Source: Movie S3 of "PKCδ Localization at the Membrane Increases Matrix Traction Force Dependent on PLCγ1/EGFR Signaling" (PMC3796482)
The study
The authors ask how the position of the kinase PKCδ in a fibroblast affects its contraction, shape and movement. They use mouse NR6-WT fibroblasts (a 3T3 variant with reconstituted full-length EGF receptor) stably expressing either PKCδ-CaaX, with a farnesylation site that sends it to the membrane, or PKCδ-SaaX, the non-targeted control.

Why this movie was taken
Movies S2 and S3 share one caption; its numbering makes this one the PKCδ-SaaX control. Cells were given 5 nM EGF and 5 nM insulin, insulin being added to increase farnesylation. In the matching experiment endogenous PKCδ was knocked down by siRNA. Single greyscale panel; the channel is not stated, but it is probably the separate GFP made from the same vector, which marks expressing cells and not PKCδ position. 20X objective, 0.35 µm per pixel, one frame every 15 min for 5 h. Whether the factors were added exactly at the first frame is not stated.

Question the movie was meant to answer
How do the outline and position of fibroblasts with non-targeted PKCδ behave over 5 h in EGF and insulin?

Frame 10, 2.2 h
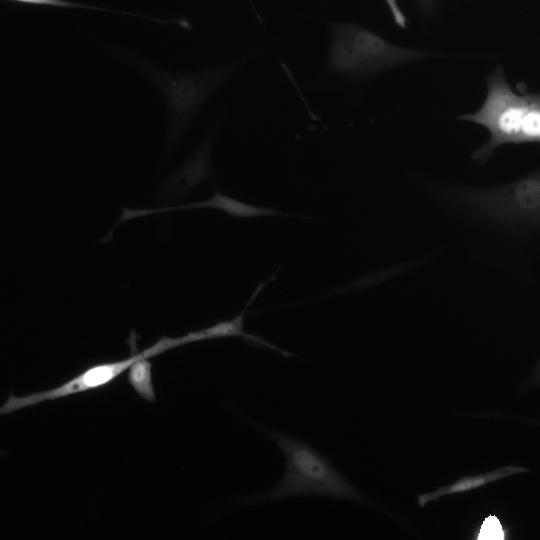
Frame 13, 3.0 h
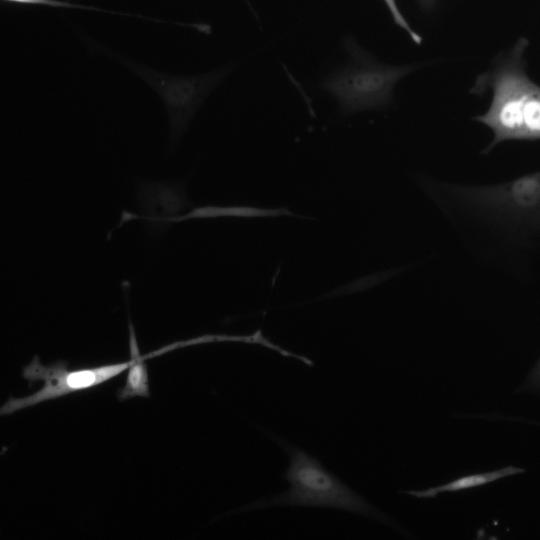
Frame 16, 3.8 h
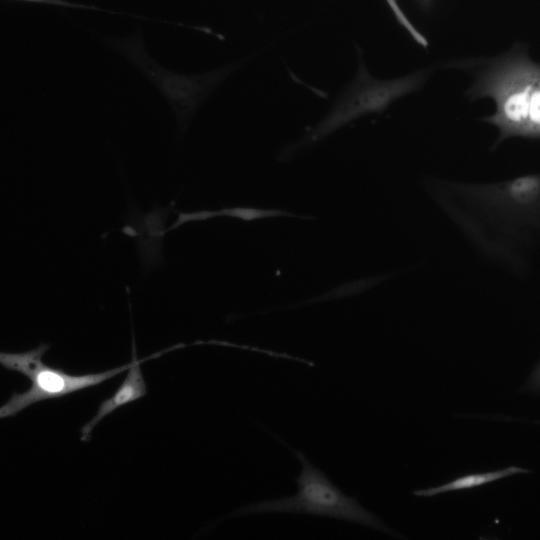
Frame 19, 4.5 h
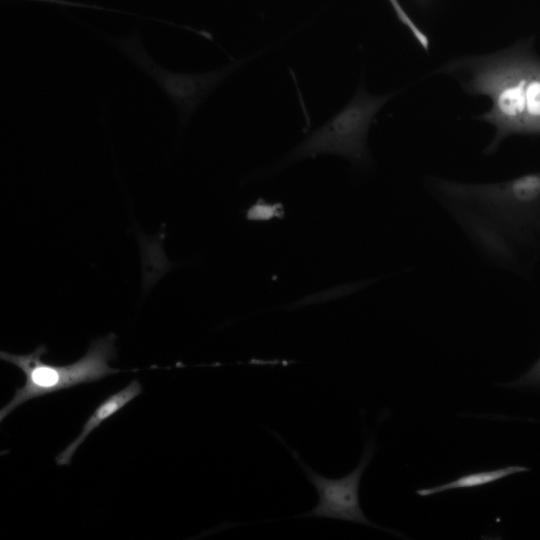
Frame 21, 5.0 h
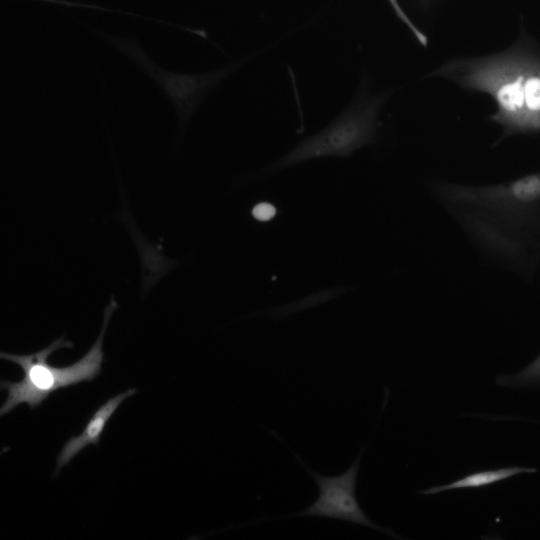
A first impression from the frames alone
Bright puncta appear on the dim neighbour around the spindle's collapse and stay with it: possible transfer of cell pieces. Seen: at 3.8 h the spindle's process is pinched around a bright bead where the dim neighbour lies across it. At 4.0 h the spindle is a compact body well away and the bead is no longer in place. A small cluster of puncta, brighter than the neighbour's cytoplasm, sits on the neighbour's near edge and remains associated with it through 5.0 h, seeming to shift slightly with it. Earlier notes do not explain these puncta. Inference: the neighbour may have torn off and kept, or engulfed, pieces of the spindle's process (trogocytosis-like), or the fragments stick to its upper surface. Nibbling is known in immune cells and some other cells; between migrating fibroblasts it would be worth documenting. The displacement is small and the puncta could instead be remnants on the substrate.

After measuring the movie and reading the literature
Bright specks ride on a fibroblast after parting
In one of two places where fibroblasts crossed and came apart, two bright specks appeared on the trailing edge of the dimmer cell and travelled with it for an hour; they may be scraps of the brighter cell or the dim cell's own material, and nothing shows that they were bitten off or swallowed.

What could not be tested comes first. The movie has one colour and no depth, so neither the donor of the specks nor their place inside or outside the cell can be shown. The one repeat available, a second crossing, did not reproduce them. The claim is therefore about one cell in one of two partings.

What is seen is secure. A dim fibroblast slides across a brighter spindle. Up to frame 15 it shows no spot above a local contrast of about 4; from frame 16 it carries one, from frame 18 two, at 8-17. From frame 16 to 21 the upper speck moves 36 px, the cell body about 32 px and nearby debris about 6 px. These are not remnants fixed to the dish. The lower speck approaches the nucleus but stays at the margin.

The first account needs two corrections. The first speck precedes the collapse and lies at a fork between the neighbour's tail and a link from the spindle, not at the pinched bead. The brighter speck is resolved only after the spindle has left; one is seen in frame 17, two in frame 18.

The donor is inferred, and the evidence divides. The lower speck rises to 1.35 times the neighbour's own body brightness, above own beads on two other cells. The upper speck, 0.74-0.91, overlaps the spindle's own bead at 0.71-0.88, so brightness does not mark it as foreign. Another dim cell carries a bright inclusion with no visible donor.

Two comparisons bear on sweeping and tearing. At upper right a fibroblast passes six dots lying on the dish: two then move with it, one is lost and three shift by about 10 px or less. So carrying of scraps is possible in this movie, but not the rule. At lower left a small cell parts from a bright cell's process; the beaded process withdraws and no speck is seen on the small cell, although its own brightness would hide a small one. Movie S1 has no crossing, and the dots in S2 brighten before contact and are not used as support.

All five source figures were viewed and none shows this; nor does the text read. The nearest opened paper shows cancer cells engulfing fibroblast tracks; a review describes uptake of migrasomes by neighbours. What would remain new is one unproven example between two fibroblasts. My estimates: dragged spindle fragments 0.45, own material 0.40, true nibbling 0.10, imaging effect 0.05. Two-colour cells with depth sections and a lysosome marker would decide it.

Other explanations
(1) The neighbour's own material (tail beads or vesicles), about 0.40. For: the first punctum is on its tail before the spindle leaves; the second appears with no donor near; the spindle makes its own bead of 0.71-0.88 relative brightness; the top-left dim cell holds a bright inclusion (peak about 100) from frame 1, undetected by about frame 16, with no donor seen. Against: the lower punctum at up to 1.35 is above both measured own-bead controls, but that is one punctum against two structures.
(2) True nibbling of a live cell, about 0.10. For: time and place. Against: 1 of 2 partings only, no engulfing shape, not shown inside, delayed second punctum.
(3) Fixed remnants on the dish: excluded for these two puncta (36 px against about 6 px).
(4) Focus, compression or noise, about 0.05: both persist 4-6 frames with steady intensity, but focus may explain the missing second punctum in frame 17. In S2 dots on the dish brighten several-fold (contrast 8 to 28 and 6 to 34) before the process reaches them, so a late appearance need not mean late arrival.
(5) The pinched bead became the puncta: poorly supported; about 45 px away on the other side.

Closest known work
Nearest opened: PMC10431708. Fibroblasts leave membrane tracks that cancer cells pinch and engulf; its introduction says migrasomes from fibroblasts can be internalised by surrounding cells. Same: fibroblast remnants handled by another cell. Differs: cancer-cell recipient, fixed tracks, uptake demonstrated. 
PMC9023195 (opened), review: migrasomes grow at tips and forks of retraction fibres and are taken up by surrounding cells. Same: bead at a fork. Differs: markers and uptake are absent here. 
PMC7956485 (opened), review of nibbling in non-immune cells, naming fibroblasts as non-professional phagocytes. 
PMC8699393 (the keyword read gave only the abstract) and PMC6837525 (search abstract only): fibroblast contents pumped into osteosarcoma cells. 
Left as new: only a possible single example between two fibroblasts at a crossing, with donor unproven.

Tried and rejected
Light balance: the spindle loss expected (about 800) is far below what overlap with the neighbour allows to be measured. Second punctum in frame 17: strongest other spot only 3.6. Brightness as proof of a foreign donor: weakened, since own beads reach 0.88 and the upper punctum lies in that range. An earlier tip ratio of 0.86 for the clipped bright cell is not used, as its body is saturated. Local contrast as a general detector: rejected, because bright cells have textured bodies at 6-12. S2 dots as sweeping evidence: dropped; one dot shifts 12 px at the end and one vanishes or jumps with a process nearby, but identity across frames is not secure and the dots brighten beforehand. Homotypic fibroblast transfer papers: none found.

